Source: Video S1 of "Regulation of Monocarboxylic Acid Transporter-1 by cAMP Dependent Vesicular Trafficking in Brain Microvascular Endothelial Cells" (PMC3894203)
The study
The authors use cultured rat brain capillary endothelial cells (RBE4 line) to study monocarboxylic acid transporter 1 (Mct1), a membrane protein that carries lactate together with protons. They tag it with fluorescent proteins to characterise the cytoplasmic vesicles containing it, and test the roles of its two intracellular ends and of cAMP signalling.

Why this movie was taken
It is part of the basic description of Mct1 vesicles in live cells; no drug treatment is mentioned. Cells transiently express mCherry-Mct1 (mCherry on the N terminus of Mct1). Red shows where the tagged transporter is, on the plasma membrane or in cytoplasmic vesicles. Epifluorescence, 100X oil objective. One main view, with a boxed inset at upper right linked by green lines to part of the cell's narrow extension at lower right. Green lines and printed captions are the authors' annotations, not signal. Printed timing: 3 s intervals, time compression about 10x; how file frames map to these intervals is unclear. No clock or scale bar.

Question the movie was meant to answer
What do Mct1-containing vesicles look like in a living cell, and how, if at all, do they behave over time relative to one another and to the plasma membrane?

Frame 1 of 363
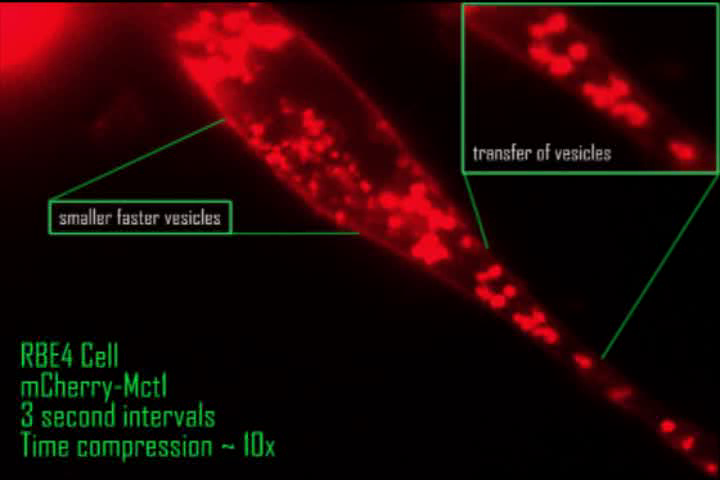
Brain capillary endothelial cells carry lactate across the blood-brain barrier with Mct1, a twelve-pass membrane protein that moves lactate and a proton together, in whichever direction their gradients favour. Only Mct1 at the plasma membrane can exchange lactate with the outside, so traffic between surface and vesicles could set the cell's transport capacity. In other cells, such vesicles travel along microtubules on kinesin and dynein, and surface transporters are internalised into endosomes that recycle them or pass them to lysosomes.

In this RBE4 cell, mCherry-Mct1 occupies both places: a thin line traces the cell edge, while much of the signal sits in cytoplasmic vesicles. These differ by region. Large vesicles crowd into clumps at the far end of the cell body and where it tapers, small separate ones fill the cytoplasm between, and the dim, vesicle-poor area beside them is probably the nucleus. In the narrow extension, vesicles form small groups and then near-single file, as expected if they share a confined track. The larger ones may be endosomes or lysosomes, possibly swollen by overexpression; mCherry survives acidity, so it cannot tell these apart.

The coming frames test whether these pools move, exchange vesicles or meet the membrane; one frame shows only their arrangement.

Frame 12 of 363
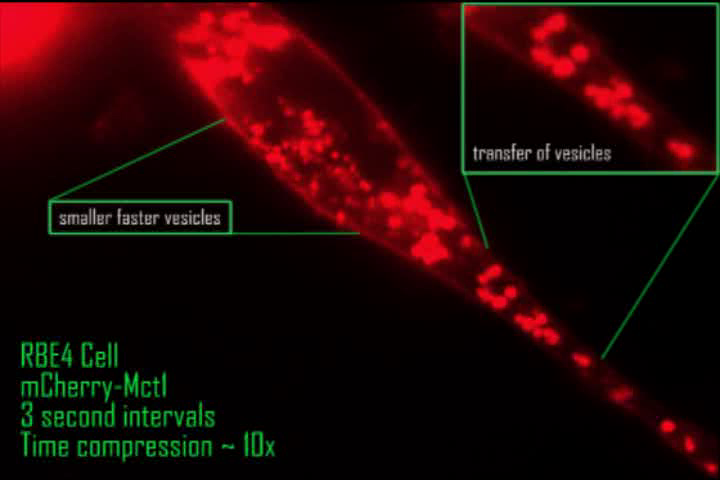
Over this short interval the cell keeps its Mct1 pools in place, while individual vesicles shift by less than about their own width. The two large clumps hold their outlines and are probably crowded or tethered, so any motor force on them yields little travel. Among the small vesicles beside the presumed nucleus, neighbours change spacing slightly.

In the extension, the middle group loosens: vesicles that looked merged become distinguishable as a notch deepens between them, while the open ring of vesicles nearer the cell body keeps its form. This suggests the group is a cluster of separate organelles, loosely held, rather than one irregular compartment. Brief, opposing pulls by kinesin and dynein could produce such jostling, but so could thermal motion or a small change in focal depth.

No vesicle has yet clearly passed between groups or joined the membrane, so the labelled "transfer" is not yet visible.

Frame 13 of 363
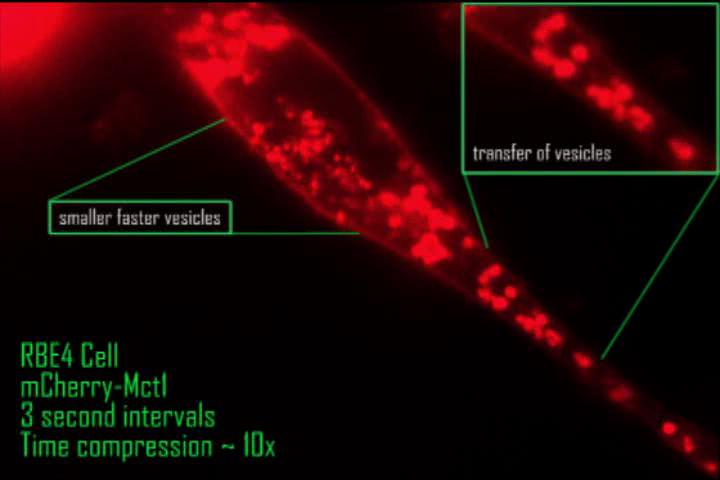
The middle group of Mct1 vesicles in the extension is coming apart: its outermost member, probably two overlapping vesicles, moves a fraction of its width toward the tip, and the notch noted earlier widens into a clearer gap. The rest of the group, the ring nearer the cell body and the next vesicle along barely shift. Movement of one member past stationary neighbours argues against stage drift, and makes a focal change less likely as the reason the group loosened.

A pull along the extension's axis fits motor transport on microtubules. If their plus ends point toward the tip, as in many cell extensions, kinesin would be the likely motor, though so short a step could still be thermal motion within a loose tether. This could be the start of the labelled "transfer", but the vesicle has not reached the next one.

The large clumps and surface Mct1 show no clear change.

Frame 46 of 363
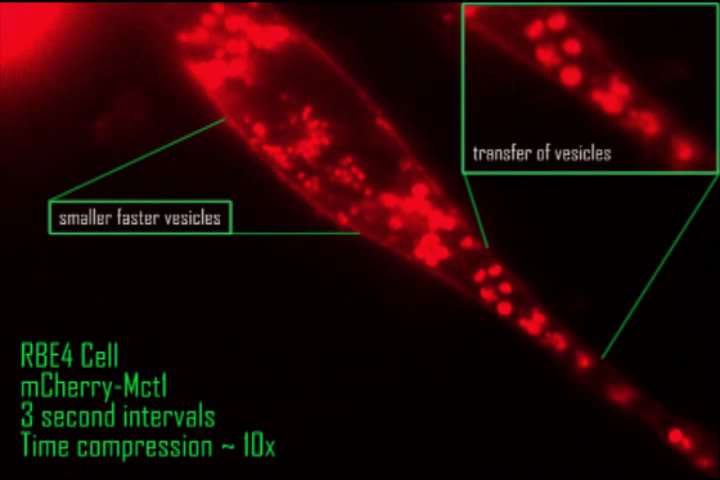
The Mct1 vesicles in the extension are rearranging within and between their groups. The open ring nearest the cell body resolves gradually into five round vesicles: its outermost member moves toward the tip, while the one beside it shifts slightly back toward the body. Near the far end, two bright vesicles draw together as a third moves bodyward. Movement in both directions along one narrow process is hard to explain by drift, and suggests individually attached organelles, probably pulled by opposing kinesin and dynein. The steps are still short enough for tethered diffusion.

The middle group does come apart. The small vesicle that linked its two halves thins to a neck, then a clear gap opens, and a dim bead is left on the far side beside the outer body while the cluster's spur draws back in. That bead has probably left the cluster, the first hint of the labelled "transfer", although the cluster may have kept part of it.

Beside the presumed nucleus, small vesicles regroup more thoroughly than the large clumps, perhaps because they meet less drag and crowding. Large vesicles at the cell's far end look more distinct, where slight refocusing may contribute. No fusion with the membrane is evident.

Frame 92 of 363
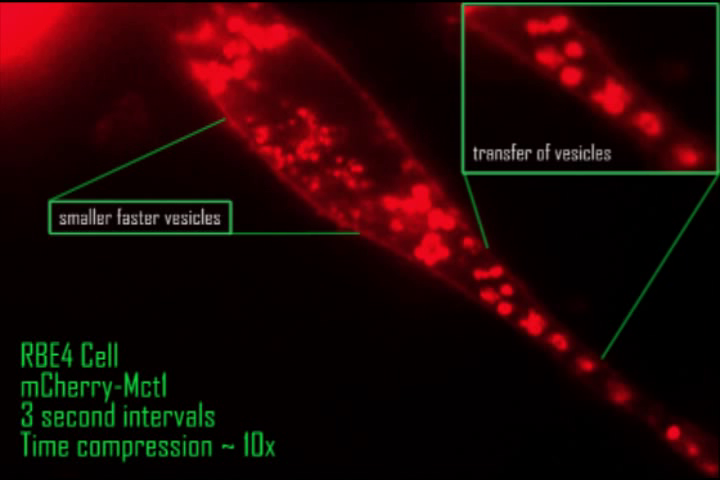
A small Mct1 vesicle in the extension now joins the outer body, a clearer case of the labelled "transfer". It first stands out as a bead in the gap, already nearer the outer body than the middle cluster; the two then form one elongated shape, which tightens into a compact ring with a dim centre. Docking with overlap would look the same as fusion, so whether its membrane has merged is unknown. The ring could be one large vesicle with Mct1 in its limiting membrane, or several packed around a gap.

In the five-vesicle group, the two vesicles nearest the cell body become linked by a faint bridge, as the lobe on one of them turns toward the other. The lobe is probably a small companion vesicle, though a membrane tubule is possible; both main vesicles keep their outlines. Near the tip, the pair that had drawn together separates again, so proximity there was reversible, as expected from opposing motors or tethered diffusion.

Small vesicles beside the presumed nucleus keep reshuffling. The clump at the taper stays put, while the one at the cell's far end loosens into more distinct vesicles and creeps slightly toward the nucleus. None visibly joins the membrane.

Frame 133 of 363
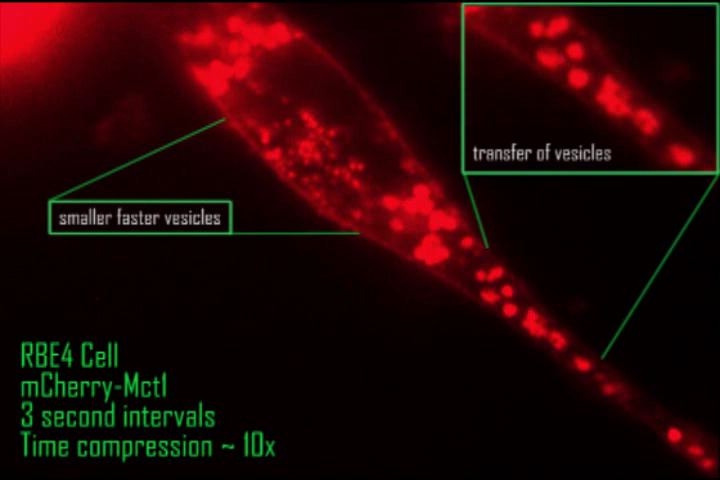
The middle cluster in the extension is now extending a Mct1-bearing lobe toward the outer ring-shaped body, nearly closing the gap between them. The lobe emerges gradually and is distinct by the end, so a vesicle is probably leaving the cluster along the process's axis. Arrival is not shown: the ring keeps its dim centre and the two remain distinguishable.

The inner vesicle group edges toward the tip, while two vesicles beyond the ring move toward the cell body, the farther one more clearly. These opposing movements again rule out simple drift and fit kinesin and dynein acting on different vesicles, though tethered diffusion could contribute. The bridge between the two innermost vesicles breaks and leaves a gap, so their contact did not lead to fusion.

Small vesicles beside the presumed nucleus keep reshuffling as the clump at the taper stays put, consistent with crowding limiting the latter. The clump at the cell's far end continues its slow creep toward the nucleus while the cell edge beside it holds still, so its vesicles are moving inside the cell, perhaps pulled by dynein or carried with the cytoplasm. Surface Mct1 persists without a visible vesicle fusing there.

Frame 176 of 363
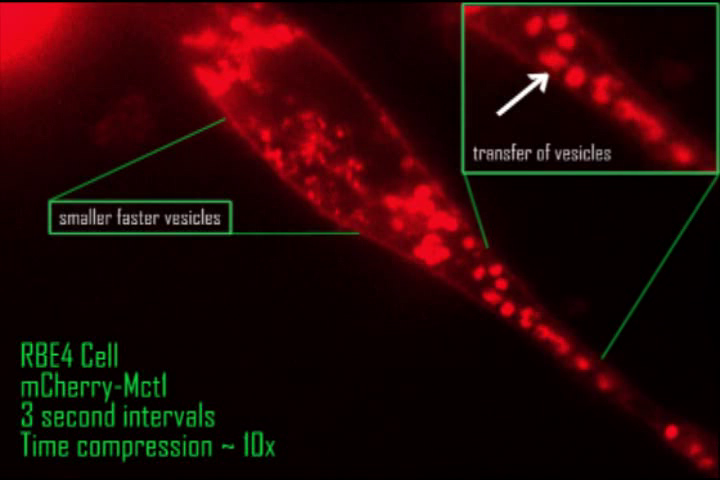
Vesicles in the extension now pass from one neighbour to another, the clearest sign so far of the labelled "transfer". The middle cluster splits: its outer part first joins the ring-shaped body by a narrow neck, then pulls away from two or three small vesicles left behind. It ends as one elongated chain with the outer body, whose dim centre is no longer distinct. Probably some vesicles stayed attached to the moving neighbour, by tethers or shared motors; fusion with mixing of membrane Mct1 is possible, but overlap would look the same.

In the inner group, the small vesicle beside one of the innermost pair spans the gap, then disappears as the two separate, leaving the other rounder and larger. It probably changed partners, so the earlier bridge was perhaps this vesicle rather than a tubule. The vesicle the authors now point to has so far only shifted and changed outline.

Farther out, vesicles drift bodyward while the nearer chain stays, and none visibly reaches the surface.

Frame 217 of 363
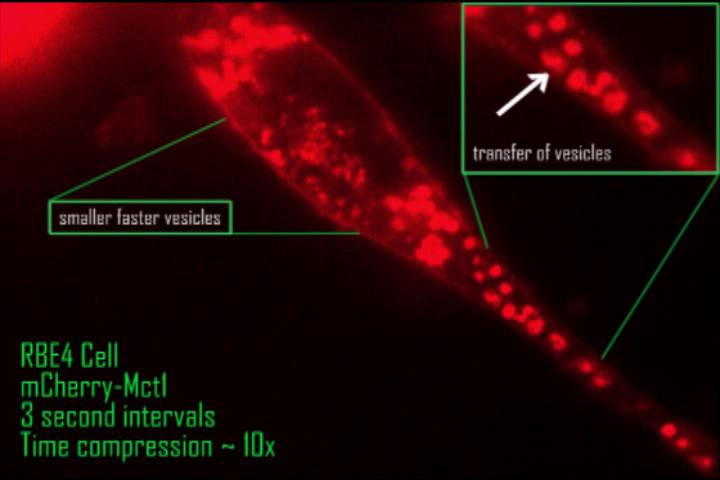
The moving vesicles in the extension now return to the middle cluster, so the "transfer" between neighbours is reversible. The chain first stretches back until it touches the vesicles left behind, then its inner part parts from the outer body and merges into the cluster. The outer body regains its dim centre once freed, so lasting fusion now looks unlikely; overlap or temporary tethering fits better. Travel against the earlier direction along the same process suggests a switch between kinesin and dynein, though recoil of a tether is possible.

The cluster then opens into a curved row: a large ring-shaped vesicle lies outermost, and small ones reach back to touch the round vesicle that is the outermost of the inner group. The two groups are thus linked for the first time, by the small vesicles moving rather than the round one. Nearest the cell body, the vesicle that had grown sheds a small companion toward the body and is left smaller, supporting partner exchange, by undocking or fission.

Near the tip, one vesicle moves bodyward toward its neighbour. Surface Mct1 persists, with no visible vesicle arriving.

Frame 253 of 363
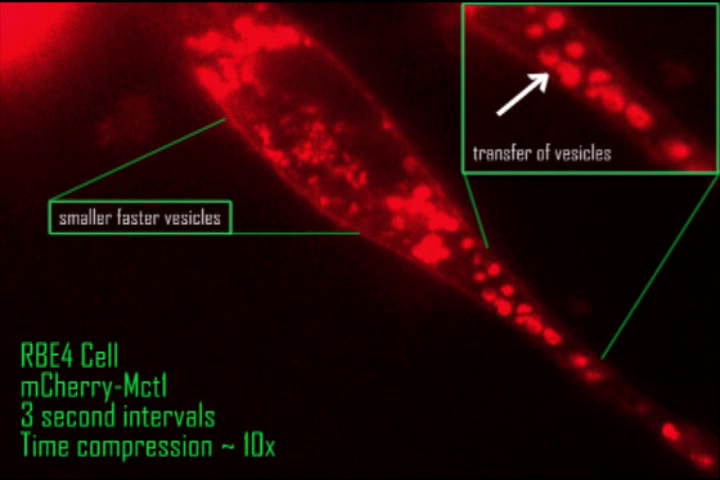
The transfer the authors label now gets under way at their arrow. The round vesicle at the outer end of the inner group first loses its small-vesicle bridge to the middle cluster. On its other side, the arrowed vesicle then draws out its small companion until it spans the gap and touches the round one. The round vesicle hardly moves, so contact is made by the companion rather than by travel of the round vesicle. By the end the arrowed vesicle is smaller and the round one carries a bulge facing it, so Mct1-bearing membrane is probably changing hands, as a small docked vesicle or through a tubule. In this projection, overlap could look the same as fusion.

The middle cluster, a few small vesicles and the large ring-shaped one, stays behind as a separate chain. The outer body stays apart at first, then closes the gap late and presses against this chain, while the next vesicles out also shift bodyward. The innermost vesicles barely move, so this is not whole-cell drift; dynein probably dominates on that outer stretch, although shared tethers could draw neighbours along.

Near the tip, the two approaching vesicles become one elongated body, which could be docking or fusion; the earlier separations favour docking. Surface Mct1 persists, with no visible delivery to the membrane.

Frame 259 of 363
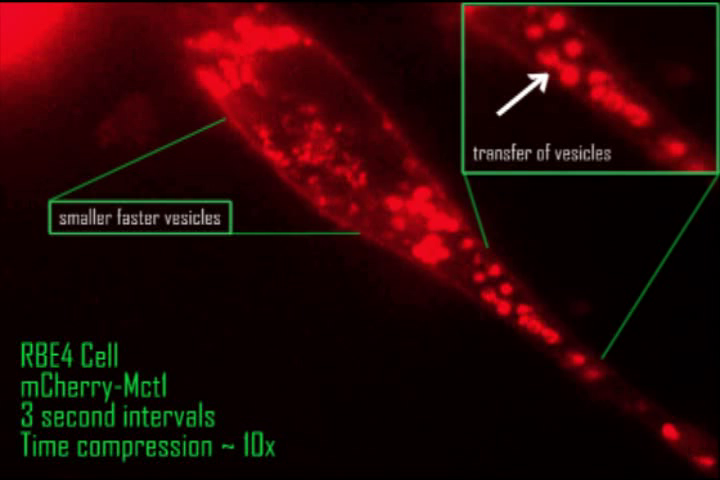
The outer body and the vesicles of the middle cluster now join into one continuous Mct1-bearing row, in a single abrupt step after no visible change. The gap between them fills. The large ring-shaped member loses its dim centre and is replaced by a narrower string of small beads, while the small vesicle at the row's inner end becomes rounder and more distinct. Several small vesicles probably slid into line along a shared track, so that "ring" may have been a packed group rather than one large vesicle. Stretching of a large vesicle, or brief fusion, could look similar, and the outer body has separated from this cluster before.

In the same step the bulge on the round vesicle draws out again into a distinct bridge to the arrowed vesicle, whose near side brightens. The small companion has probably slid partway back, so the handover is not yet settled; a tubule between the two would look similar. The large clumps and surface Mct1 show no clear change, so this remains exchange between vesicles, not delivery to the membrane.

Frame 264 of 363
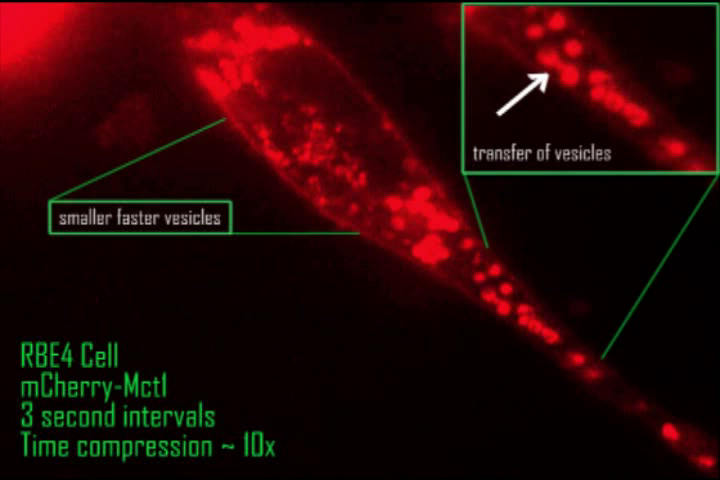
The Mct1 vesicles hold the arrangement they had just reached. The joined row in the extension stays continuous and beaded, the bridge between the arrowed vesicle and the round one remains, and even the small, usually restless vesicles beside the presumed nucleus show no displacement beyond slight flicker in their outlines. The large clumps and surface Mct1 are also unchanged.

Because fast and slow vesicles pause together, this is no new sampling of the cell (images taken 3 s apart, each held over about six file frames) rather than a shared stop of motors. That also tempers my last note: the "abrupt" joining of the row may have been a smooth slide over a few seconds between two samples, so it says little about the speed of transport. Nor does this stillness show that the contacts are stable, or decide between docking and fusion.

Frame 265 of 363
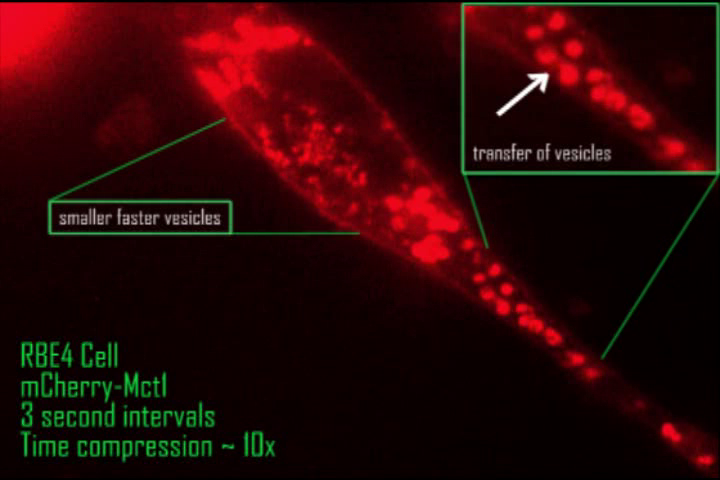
The joined row in the extension comes apart again within one step, so that contact was brief, about one 3 s sample. The outer body shifts slightly toward the tip and regains its dim centre, leaving a gap from the two beads that remain paired, while the small vesicle at the row's inner end separates more clearly from them. The return of the ring is hard to square with lasting fusion, and suggests vesicles that overlap or tether, then part.

The bridge between the arrowed vesicle and the round one thins in the same step. The arrowed vesicle draws in its near side, while the round one keeps a tapered bulge toward it, so most of the bridging companion is now probably on the round vesicle's side. Whether it is a small vesicle docked there, a tubule being drawn in, or simply hidden by overlap cannot be told.

Such opposite shifts fit separate motor pulls, or recoil. The large clumps and surface Mct1 show no clear change.

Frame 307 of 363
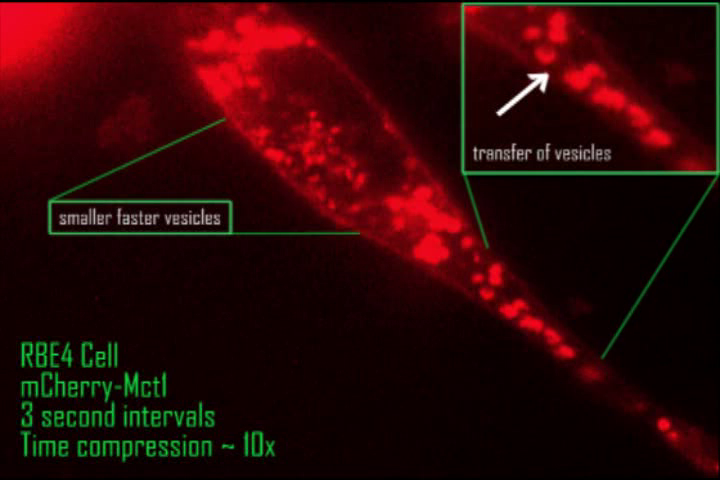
The exchange at the arrow is completed, and the round vesicle then leaves its group. The thread to the arrowed vesicle disappears, leaving the arrowed vesicle compact and without its companion, its outline about an eighth smaller than before contact, and the round one about a tenth larger, while their neighbour changes little. Mct1 has therefore probably passed to the round vesicle, carried by the companion; whether the companion fused or only docked is not resolved.

The round vesicle next touches the small vesicle at the row's inner end, then both form one lumpy body that starts tipward, opening a clear gap from the arrowed vesicle. That vesicle stays put, so separate tethering or motor pull is more likely than drift. Kinesin may be gaining on the round vesicle, but its new neighbour could also be pulling it.

Farther out, a vesicle moves bodyward, against this direction, until it nearly meets the outer body, whose dim centre becomes indistinct. In the inner group, two vesicles draw together into one elongated shape late on. Near the tip, the elongated body separates into two vesicles, which supports my earlier preference for docking over fusion. The outermost tip vesicle moves out past the edge of the field, so its loss says nothing about delivery to the membrane.

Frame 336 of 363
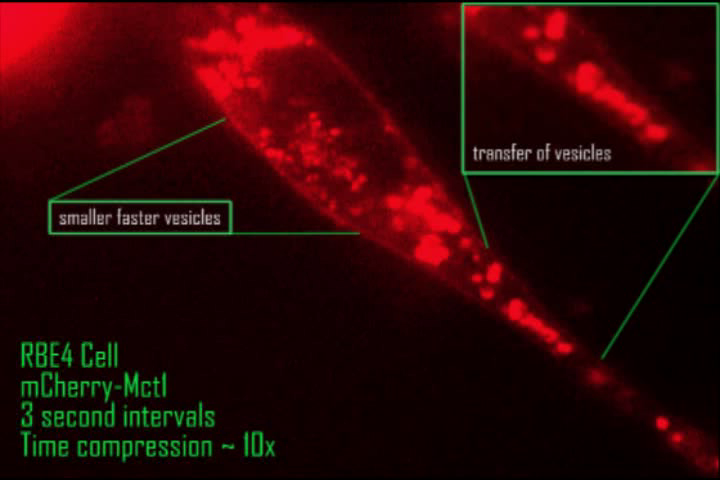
The round vesicle completes its move from the inner group to the row, while the arrowed vesicle stays behind across a widening gap. It and its small companion first keep their lumpy outline, then draw together into one larger, smoother oval body that edges tipward and rests against the row. At about the same time, the separate bodies of the row close up into a nearly continuous chain, with the outermost still marked off by a notch. Kinesin could be carrying the round vesicle tipward while dynein presses the outer ones bodyward, although tethers pulling neighbours together would look similar.

Two bodies are now the best candidates for fusion. The oval loses the outline between its two members through several views, and in the inner group the pair that had drawn together loses its waist and becomes one smooth, elongated body. Close overlap remains possible for both, as earlier merged shapes came apart again.

Near the tip, the two vesicles move farther apart, again favouring docking for that pair. Surface Mct1 and the large clumps show no clear change.

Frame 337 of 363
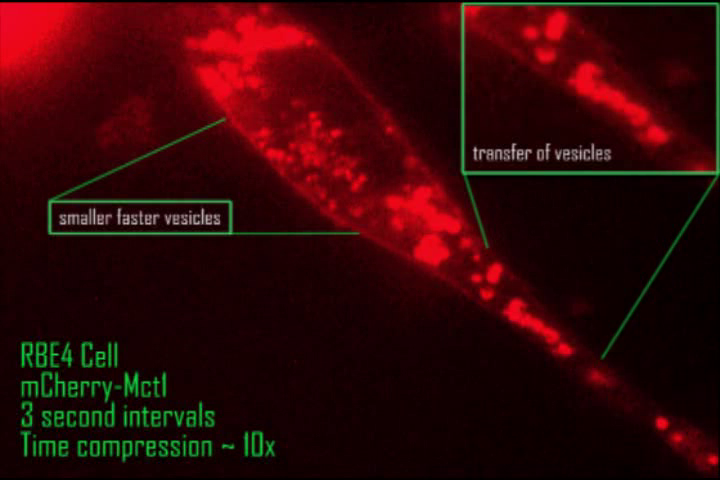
The round vesicle now joins the row: the gap between its oval body and the row's inner end fills within one step, leaving a continuous Mct1-bearing chain. As it joins, the oval loses its smooth outline and becomes lumpy, with a small bulge on the bodyward side. This weakens my last note's suggestion of fusion for this body, since the oval was probably two or more closely packed vesicles that have shifted against each other, though a fused compartment deformed by motor pull or membrane tension could look similar. The elongated body in the inner group stays smooth.

The outermost body of the row stays marked off by its notch and edges tipward at most slightly, and the vesicle the authors pointed to keeps its place, so the joining is local. Near the tip, a distinct vesicle comes back into view at the edge of the field, so it had left the field rather than being lost at the membrane. Surface Mct1 and the large clumps show no clear change.

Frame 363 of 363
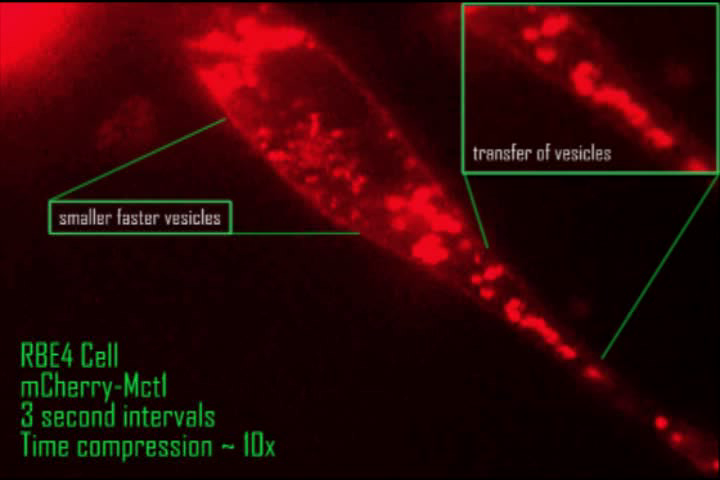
The Mct1 vesicles in the extension keep trading contacts to the end of the movie. The body that had just joined the row is soon marked off from it again by a narrow notch and takes on a curved, lobed outline, as expected of closely packed vesicles that touch without lasting fusion. At the row's other end, the outermost body edges tipward while the next vesicle out moves bodyward, narrowing the gap between them. These opposite movements again fit separate motor pulls, or tethers drawing neighbours together.

In the inner group, the elongated body swings from lying across its neighbours to pointing at the small vesicle beside it, touching it at last by a thin bridge. It turns as one piece and shows no waist, which fits fusion of the two vesicles that formed it, though two tightly docked vesicles could pivot together.

Small vesicles beside the presumed nucleus reshuffle as the clump at the taper holds. Over the whole movie the far clump has crept about one large vesicle's width toward the nucleus. Mct1 vesicles repeatedly meet, part and change partners, and one small vesicle probably passed from one to another, but neither membrane fusion nor delivery to the surface is proved.

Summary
Mct1 carries lactate together with protons, and only its surface copies can exchange lactate with the outside. In this RBE4 cell, mCherry-Mct1 marks both the plasma membrane and many vesicles throughout. Each 3 s image is held for about six file frames, so the movie spans about 3 minutes; numbers below are file frames.

The clump at the taper stays in place, the clump at the cell's far end creeps about one large vesicle's width toward the nucleus, and small vesicles beside the presumed nucleus keep reshuffling. In the extension, a small vesicle parts from the middle cluster by 46 and joins an outer body by about 70. Part of the cluster joins that outer body by 176, then returns by 217. At the authors' arrow, a vesicle's small companion reaches the round vesicle beside it (about 229-268, roughly 20 s); by 277 the donor is smaller and the round vesicle larger. The round vesicle, a member of the inner group from the start, then moves into the row (about 300-337). Neighbours move in opposite directions (133, 307, 363), probably pulled by kinesin and dynein, although tethers and diffusion could contribute.

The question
The movie answers this partly. Mct1 vesicles range from small, separate puncta to large round bodies, some with dim centres, gathered into clumps and rows (1, 92, 265). They move in short, mostly reversible steps and repeatedly meet, part and change partners (176, 217, 253-277, 300-337), which clearly shows association between vesicles. One small Mct1-bearing vesicle probably passes from one large vesicle to another at the arrow. Whether membranes merge is not shown, since overlap, docking and brief fusion look alike in epifluorescence. Surface Mct1 persists, but no vesicle is seen fusing with or budding from the membrane. Sampling at 3 s could miss such events, so this does not exclude them. One untreated cell cannot show how typical the behaviour is.

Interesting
1. Most contacts end in separation (217, 265), but two outcomes last: the transfer at the arrow, and two inner vesicles that become one waistless body, which turns as a unit (301-363). In HeLa cells, endosomes exchange cargo during kiss-and-run contacts lasting seconds (PMC9359993), which 3 s sampling would barely resolve. I am confident of the separations and fairly sure of the transfer, but not of fusion. Photoactivating tagged Mct1 in one vesicle would show whether label passes to its partner.

2. Neighbours in one narrow process move oppositely (133, 307, 363), so each probably has its own motors or tethers. I am moderately sure. Tracking with labelled microtubule ends, then depolymerising microtubules or inhibiting dynein, would separate transport from diffusion and recoil.

3. The large clumps differ: the one at the taper holds its place while the far one creeps inward and small vesicles reshuffle. They could be different compartments, such as lysosomes and recycling endosomes, or one type limited by size, crowding or overexpression. The difference is clear; its cause is a guess. Rab5, Rab11 and LAMP1 markers, with Mct1 tagged at its own gene, would test this. A pH-sensitive tag in an extracellular loop, imaged by TIRF, could reveal which vesicles reach the surface.

